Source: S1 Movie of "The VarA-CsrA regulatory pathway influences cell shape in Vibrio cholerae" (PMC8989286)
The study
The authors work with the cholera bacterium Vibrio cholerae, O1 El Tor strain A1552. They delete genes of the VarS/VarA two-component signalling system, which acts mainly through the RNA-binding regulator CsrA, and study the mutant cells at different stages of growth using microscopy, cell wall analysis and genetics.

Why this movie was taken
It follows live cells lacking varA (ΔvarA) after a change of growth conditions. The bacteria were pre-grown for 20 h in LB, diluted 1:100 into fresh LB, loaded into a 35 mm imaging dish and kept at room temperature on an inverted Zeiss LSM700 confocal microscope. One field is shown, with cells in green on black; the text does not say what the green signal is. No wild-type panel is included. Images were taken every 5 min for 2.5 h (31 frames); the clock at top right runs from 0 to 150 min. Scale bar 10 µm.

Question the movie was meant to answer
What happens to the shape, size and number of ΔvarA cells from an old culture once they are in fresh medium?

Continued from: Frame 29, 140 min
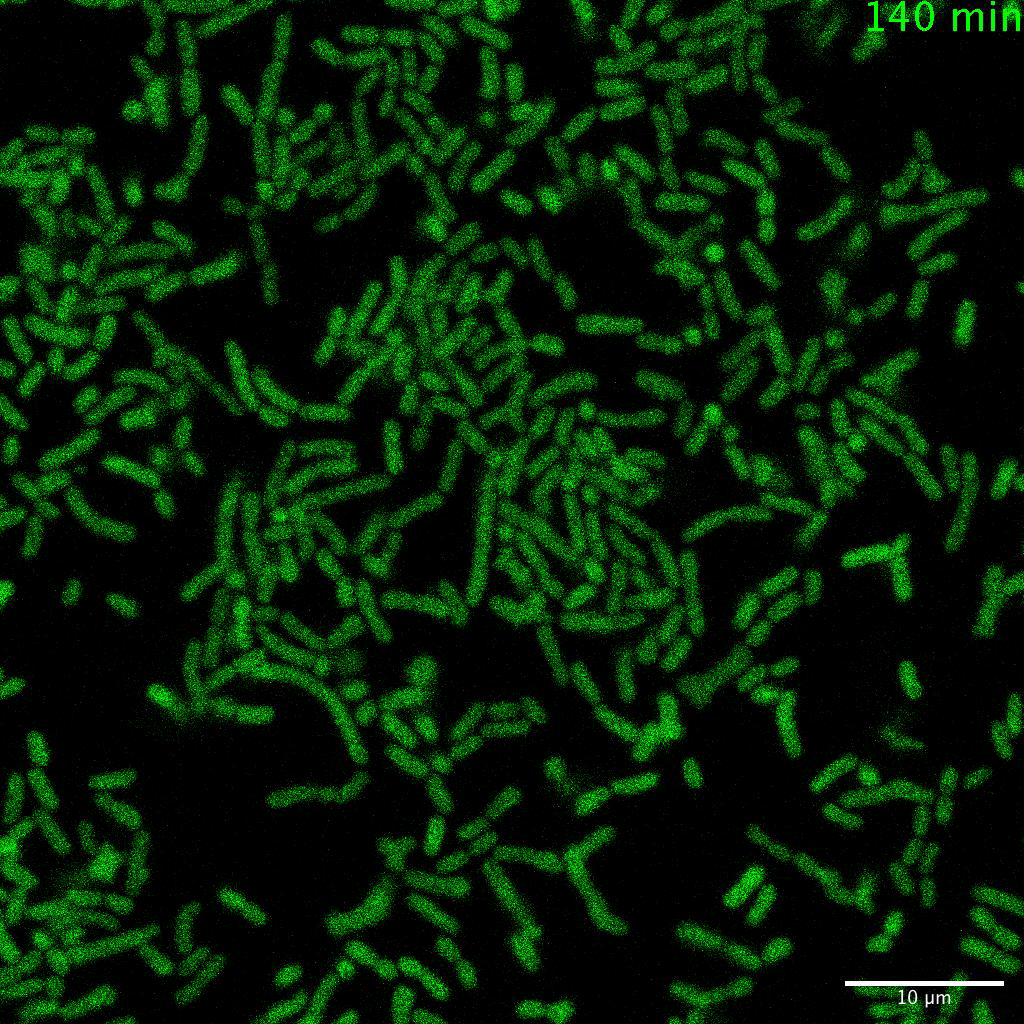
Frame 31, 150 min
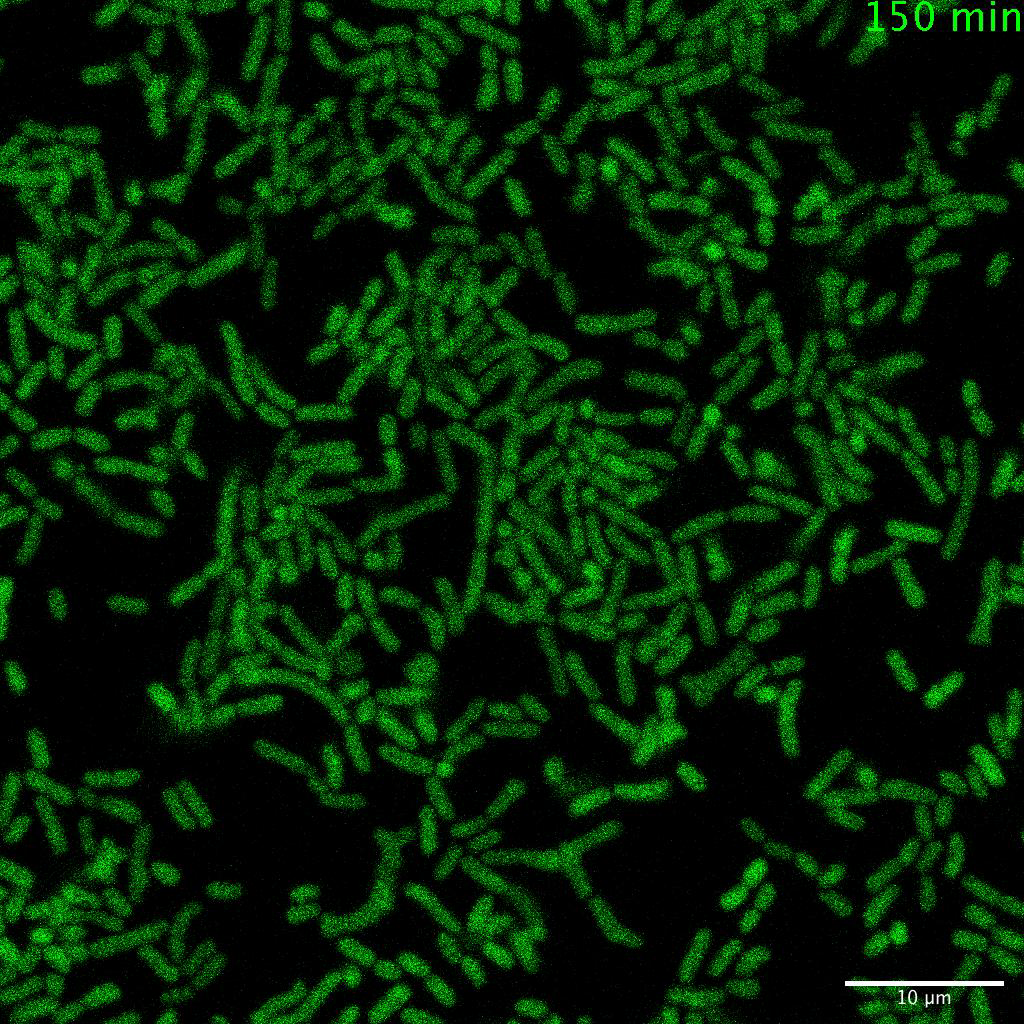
By the end, most ΔvarA cells are elongating and dividing steadily, and nearly all are rods. The 5 µm rod at the right edge of the central cluster divides. Farther right, a curved cell of about 5.6 µm pinches into two near-equal halves and a short rod becomes two, while the long curved neighbour reaches about 7 µm without a clear waist. The filament at the cluster's left edge reaches nearly 10 µm with at most a shallow waist. Septation timing therefore still varies widely, even where growth is fast.

The three-armed cell near the bottom, which descends from the 2 µm sphere, keeps its side arm and gains a constriction along its lower arm, where a slim rod is separating. This makes a passing overlap less likely and fits new rods budding off a misshapen wall that persists. The flared cell below the central cluster stays dim and about 5 µm long while its neighbours grow around it, as an empty or dead cell would.

The rounding thus looks like a reversible state of most old ΔvarA cells: wall synthesis can rebuild rods without VarA, probably once nutrients return and old wall is diluted. Settling and drifting cells still inflate counts, and without wild type the movie cannot show how VarA loss causes rounding.

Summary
In *V. cholerae*, side-wall peptidoglycan synthesis (MreB-guided) lengthens the rod and FtsZ-directed septation divides it. Without VarA, CsrA is expected to stay largely unrestrained, altering many mRNAs (PMC6550530). At 0 min, old ΔvarA cells are mostly round to oval, about 1.2–1.7 µm across. Growth restarts slowly: over the first 20 min round cells gain about a sixth in area by swelling slightly in all directions, while already elongated cells lengthen at constant width. By 40 min many cells have lengthened, and the two-lobed cell below the central clusters has nearly pinched in two. By 80 min elongation and division are widespread, and wider cells divide too. From 100 to 120 min some lineages have divided again, and slim rods separate from swollen partners, probably because new side wall is built at rod width while old wall persists. At 120–125 min one flared cell abruptly loses a third of its signal and stops growing, probably through envelope failure. By 150 min nearly all cells are rods, many gently curved, with a few branched, flared or filamentous cells remaining.

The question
Fresh medium returns round ΔvarA cells to growth as rods. Shape changes from round or oval (0 min) to mixed ovals and short rods (40 min), mostly rods (80–120 min), then almost entirely rods (150 min). One 2 µm sphere can be followed until it lengthens to nearly 7 µm and releases a slim rod. Most cells lie between about 1.3 and 5 µm, some reach 7 µm and one nearly 10 µm undivided, while wide bodies give way to slimmer ones; growing rods double in roughly 40–60 min. Number rises from about one hundred to several hundred, through visible division plus settling from above. In the first 40 min, appearances in empty space (about 36) can account for nearly the whole rise. The movie clearly shows that rounding is reversible for shape and size. It answers number only partly, because arrivals inflate counts, and it cannot tie rounding to varA loss without wild type.

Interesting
1. Branched and flared cells, such as the three-armed cell near the bottom at 150 min, keep their swollen region while slim rods form from their arms. Old wall may be inert and inherited by one daughter. *V. cholerae* spheroplasts recovering in other work also make rod-width branches that divide into rods (PMC10602287). I am moderately sure, since overlap could mimic some branches. Pulse-chase with fluorescent D-amino acids, with lineage tracking, would test it.

2. Exit from the round state is uneven: at 80 min dividing rods lie near unchanged spheres, a few spheres remain at 120 min, and one rod at the left edge of the central cluster grows from about 4 to nearly 10 µm in 50 min without dividing. Cells may differ in wall damage, energy reserves, CsrA activity or division control. The unevenness is clear, its cause unknown. Single-cell tracking with an FtsZ marker and a CsrA-target reporter would help.

3. The flared cell below the central cluster dims within 5 min, then stays at 5 µm to the end, so regrowth may be risky for a misshapen wall. I am fairly sure of the drop and the arrest, less sure that it means lysis. Elsewhere the signal per cell rises slightly to 40 min and then declines gradually, as dilution by growth or slimming would give; a slow-growing sphere keeps its brightness to 100 min, which argues against strong bleaching. A membrane-integrity dye would settle the flared cell's fate.

